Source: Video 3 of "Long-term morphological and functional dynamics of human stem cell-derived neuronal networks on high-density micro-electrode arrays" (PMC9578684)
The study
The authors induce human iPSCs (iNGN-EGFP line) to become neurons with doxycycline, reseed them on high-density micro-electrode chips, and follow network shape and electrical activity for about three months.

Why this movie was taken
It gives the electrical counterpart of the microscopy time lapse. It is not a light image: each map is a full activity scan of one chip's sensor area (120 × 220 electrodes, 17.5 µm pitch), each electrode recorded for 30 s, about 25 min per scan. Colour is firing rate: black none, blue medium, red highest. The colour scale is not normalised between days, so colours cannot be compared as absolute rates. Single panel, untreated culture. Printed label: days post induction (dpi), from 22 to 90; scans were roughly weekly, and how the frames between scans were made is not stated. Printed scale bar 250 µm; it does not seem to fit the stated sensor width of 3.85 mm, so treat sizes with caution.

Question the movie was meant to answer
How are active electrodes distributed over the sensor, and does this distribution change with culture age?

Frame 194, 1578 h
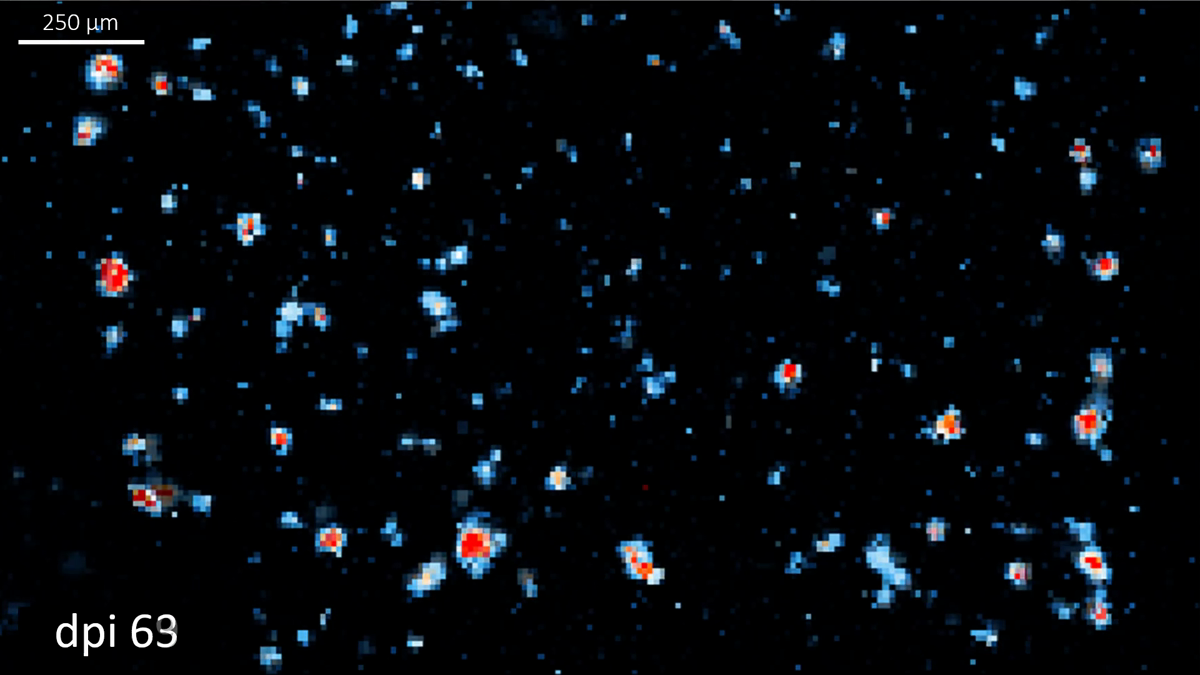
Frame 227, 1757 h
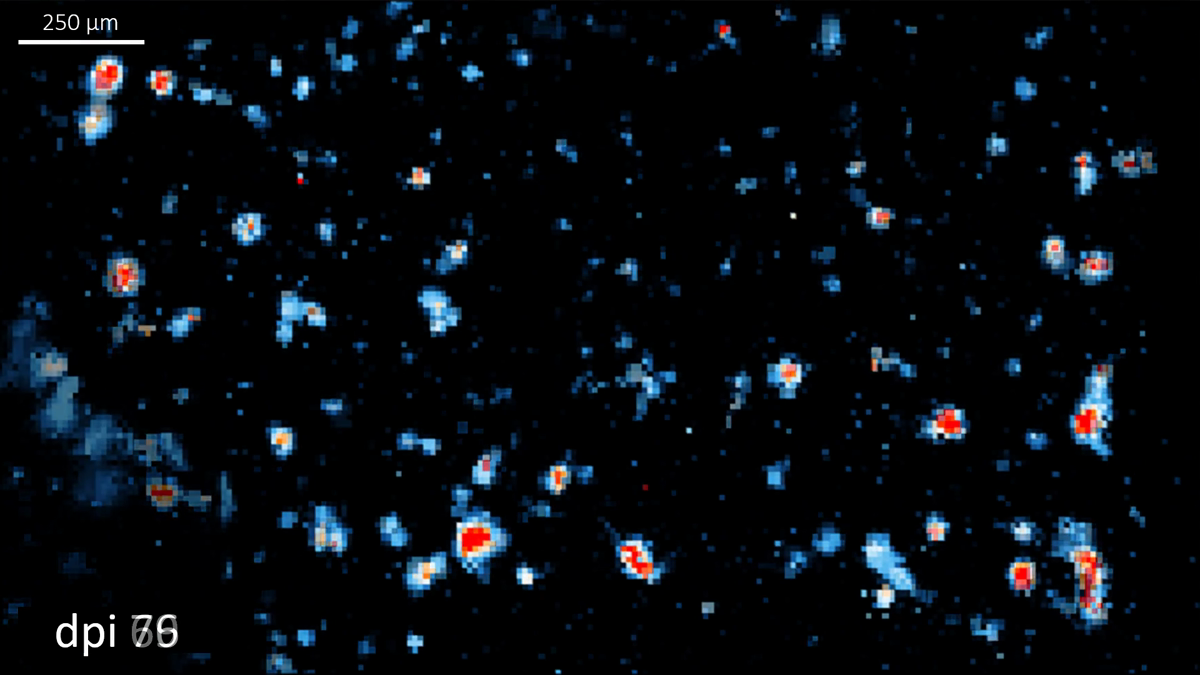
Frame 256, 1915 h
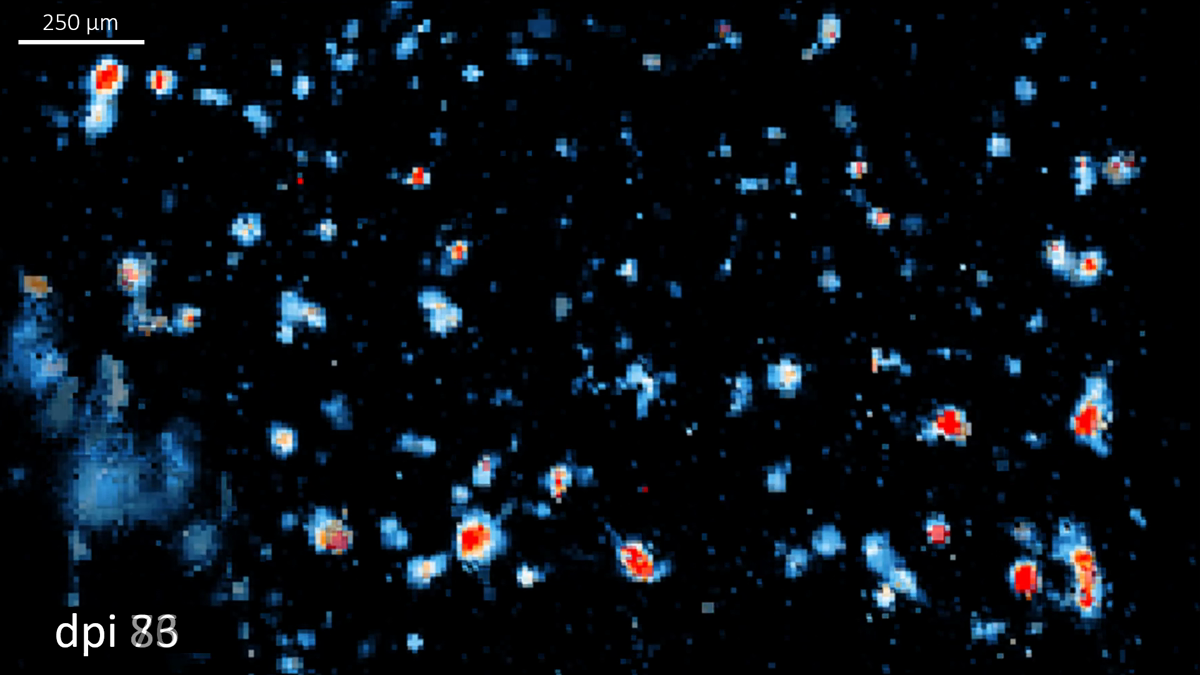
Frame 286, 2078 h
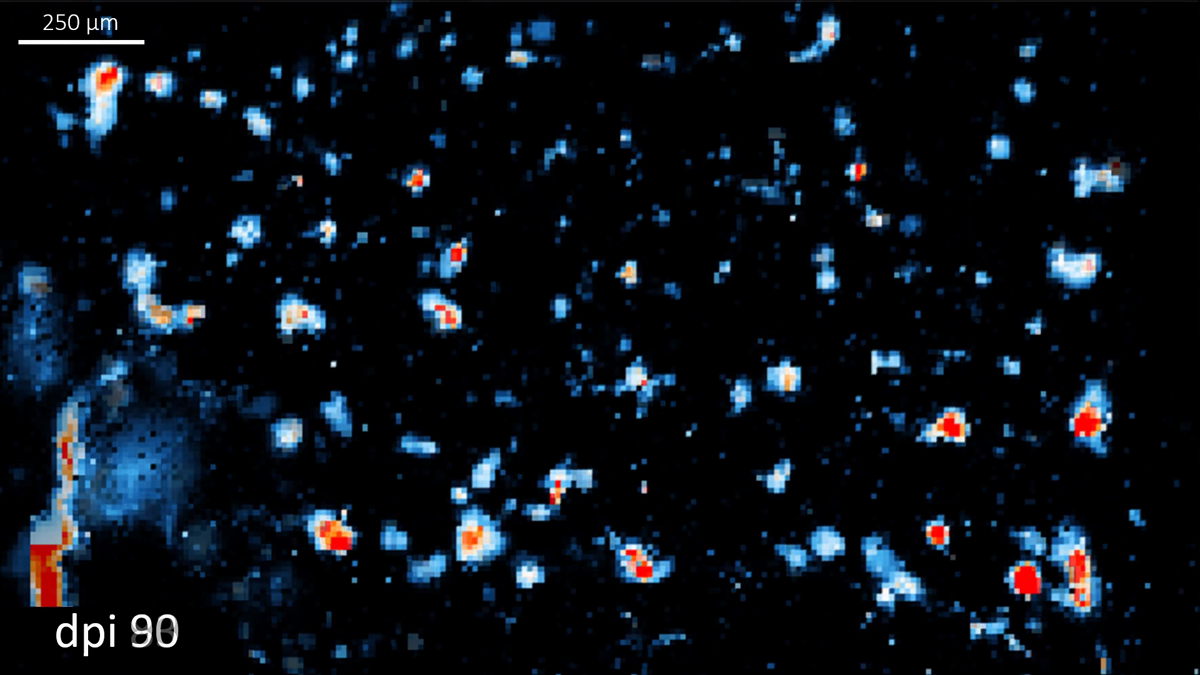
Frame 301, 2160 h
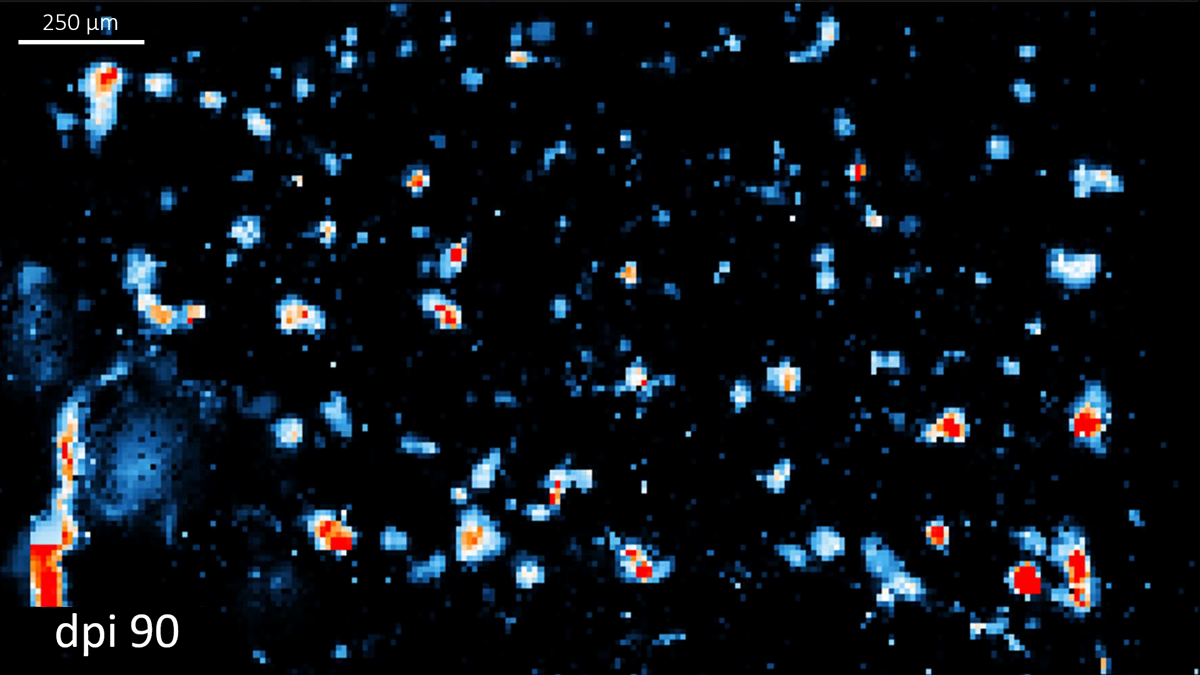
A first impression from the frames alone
Smooth, graded firing over hundreds of micrometres suggests one shared source rather than many independent neurons. Seen: neighbouring electrodes in these fields have nearly equal rates that fall gradually from centre to rim over roughly 20-25 electrodes, whereas neuronal foci have fast cores a few electrodes wide. Established: extracellular spikes of single neurons usually fall off within tens to about a hundred micrometres. Inference: many electrodes may count the same large or slow events, from a synchronous population, a thick aggregate held under a resistive cell layer, or gap-junction-coupled excitable cells. Locally raised noise could also produce smooth rates. The map cannot show synchrony.

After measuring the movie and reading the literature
Broad dim firing patches under a cell mass
On one chip, all four very broad, dim firing patches lie mostly where a bright green cell mass had spread over the sensor, and the map cannot tell whether they come from one shared electrical source or from many cells.

The test this claim needs, whether neighbouring electrodes record the same events at the same moment, cannot be run: the movie holds only rates, and electrodes were scanned in successive groups. What follows concerns one chip and three scans.

Broad dim patches are real. They persist through the true scan frames, and the 76 dpi patch is printed in Fig 2C. None of 370 active components at 22-63 dpi was both broad and dim. At 76-90 dpi, 4 of 195 were dim and covered 155-506 electrodes, all at the left or lower left, against a median near 35. Rates fall over about 8-12 electrodes from centre to rim; clusters fall within about 4.

'Nearly equal' neighbours is not supported. In 5 of 5 field regions adjacent electrodes differ by 19-35%, against 17-20% in clusters, and local scatter exceeds simulated independent counts. The evidence is not one-sided: neighbour differences come close to the simulation in 2 of 5 regions, 4 of 5 fields have lower scatter than clusters, and a further correlation test did not separate the cases. Sharing is therefore unsupported, not excluded. A bright rectangle beside the 90 dpi field does show near-identical rows, but its straight cut edges suggest a transient within one recording block; block-wise scanning is described for this kind of array.

The microscopy adds context the first reader lacked. A bright EGFP mass, visible at 63 dpi, grows over the corner to about 0.68 mm2 by 90 dpi. All 4 broad dim fields lie mostly inside it (65-99%). Against this link, random placement reaches such overlap with p below 0.05 for only 2 of 4, and repeated scans are not independent. At 69 dpi electrodes under the mass were quieter than elsewhere, and more than half remain silent later.

The simplest account is dense tissue with many overlapping sources over the electrodes, as in multi-unit maps of organoid slices (PMC9474390). Position and timing are seen; the cause, the identity of the mass and any coupling are untested. Noise raised under the mass and shared events are live rivals.

The paper shows both mass and field in Fig 2 but discusses neither in the text I read. The practical point is modest: before pooling rates from this corner of this chip after 69 dpi with the rest of the network, the raw traces should be checked.

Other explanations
1. One shared large or slow event (synchronous tissue, resistive layer, gap junctions): about 20%. For: breadth, and an overlying confluent mass. Against: in 5 of 5 regions local scatter exceeds independent counting; a Video 6 screen shows a high-pass near 300 Hz, which would weaken slow events. Not excluded: sequential 30 s blocks, bursts and unequal thresholds add scatter and could hide sharing. My added residual-correlation test did not discriminate: fields 0.28-0.53 at one electrode, Poisson simulation 0.26-0.49, foci 0.70-0.73.

2. Locally raised noise or an electrical or mechanical transient: about 20%. For: broad dim fields (4 of 4) are under the mass, rates are low, and the adjacent 90 dpi rectangle is cut along straight edges like a block-limited transient. Against: 'active' electrodes needed mean amplitude above 20 uV, although whether the map is filtered this way is not stated.

3. Display artefact: below 5%. Fields persist through the hold frames at 3 of 3 ages, are unsaturated (0% above 0.9), and the 76 dpi field is in Fig 2C. Dissolves do explain frame 223.

4. Scan-order pattern within fields: low. Best z 3.1 of 35 patterns tested per field.

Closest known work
Nearest: PMC9474390 (opened by passages): sliced human brain organoids on an HD-MEA of the same 17.5 um pitch, whole-array scan recorded sequentially in blocks and coloured by multi-unit rate. Same: dense human neural tissue mapped by rate. Differs: defined slices. Left as new: only that an unplanned mass overrunning one iNGN chip coincides with broad dim rate fields. I did not view that paper's figure.

PMC9581577 (opened by passages): human iPSC neuron-astrocyte clusters on 60-electrode MEAs; cluster formation speeds correlated activity. Differs: 200 um spacing, no such fields.

PMC10111697 (abstract opening only): retinal pigment epithelium shows excitability and lateral signal spreading; relevant to the coupled-sheet rival, different tissue.

PMC12392918, PMC10369302 (abstract openings only): ultra-high-density field-potential imaging, a method that could test sharing.

PMC9578684: the source paper.

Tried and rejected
Poisson comparison: fields rougher in local CV in 5 of 5 regions, but near Poisson in neighbour difference in 2 of 5 at a 5 Hz scale. Residual correlation against Poisson and foci: not discriminating. Random placement of fields: 2 of 4 below 0.05. Repeating electrode pattern: nothing convincing. Video 6: network bursts are seen, but rows cannot be assigned to the field. Blur or compression as the cause of smoothness: rejected, single-electrode steps are sharp. Limits: approximate colour inversion, 83 and 90 dpi colour bars not published in the figures viewed, thresholded mass outline, one chip.

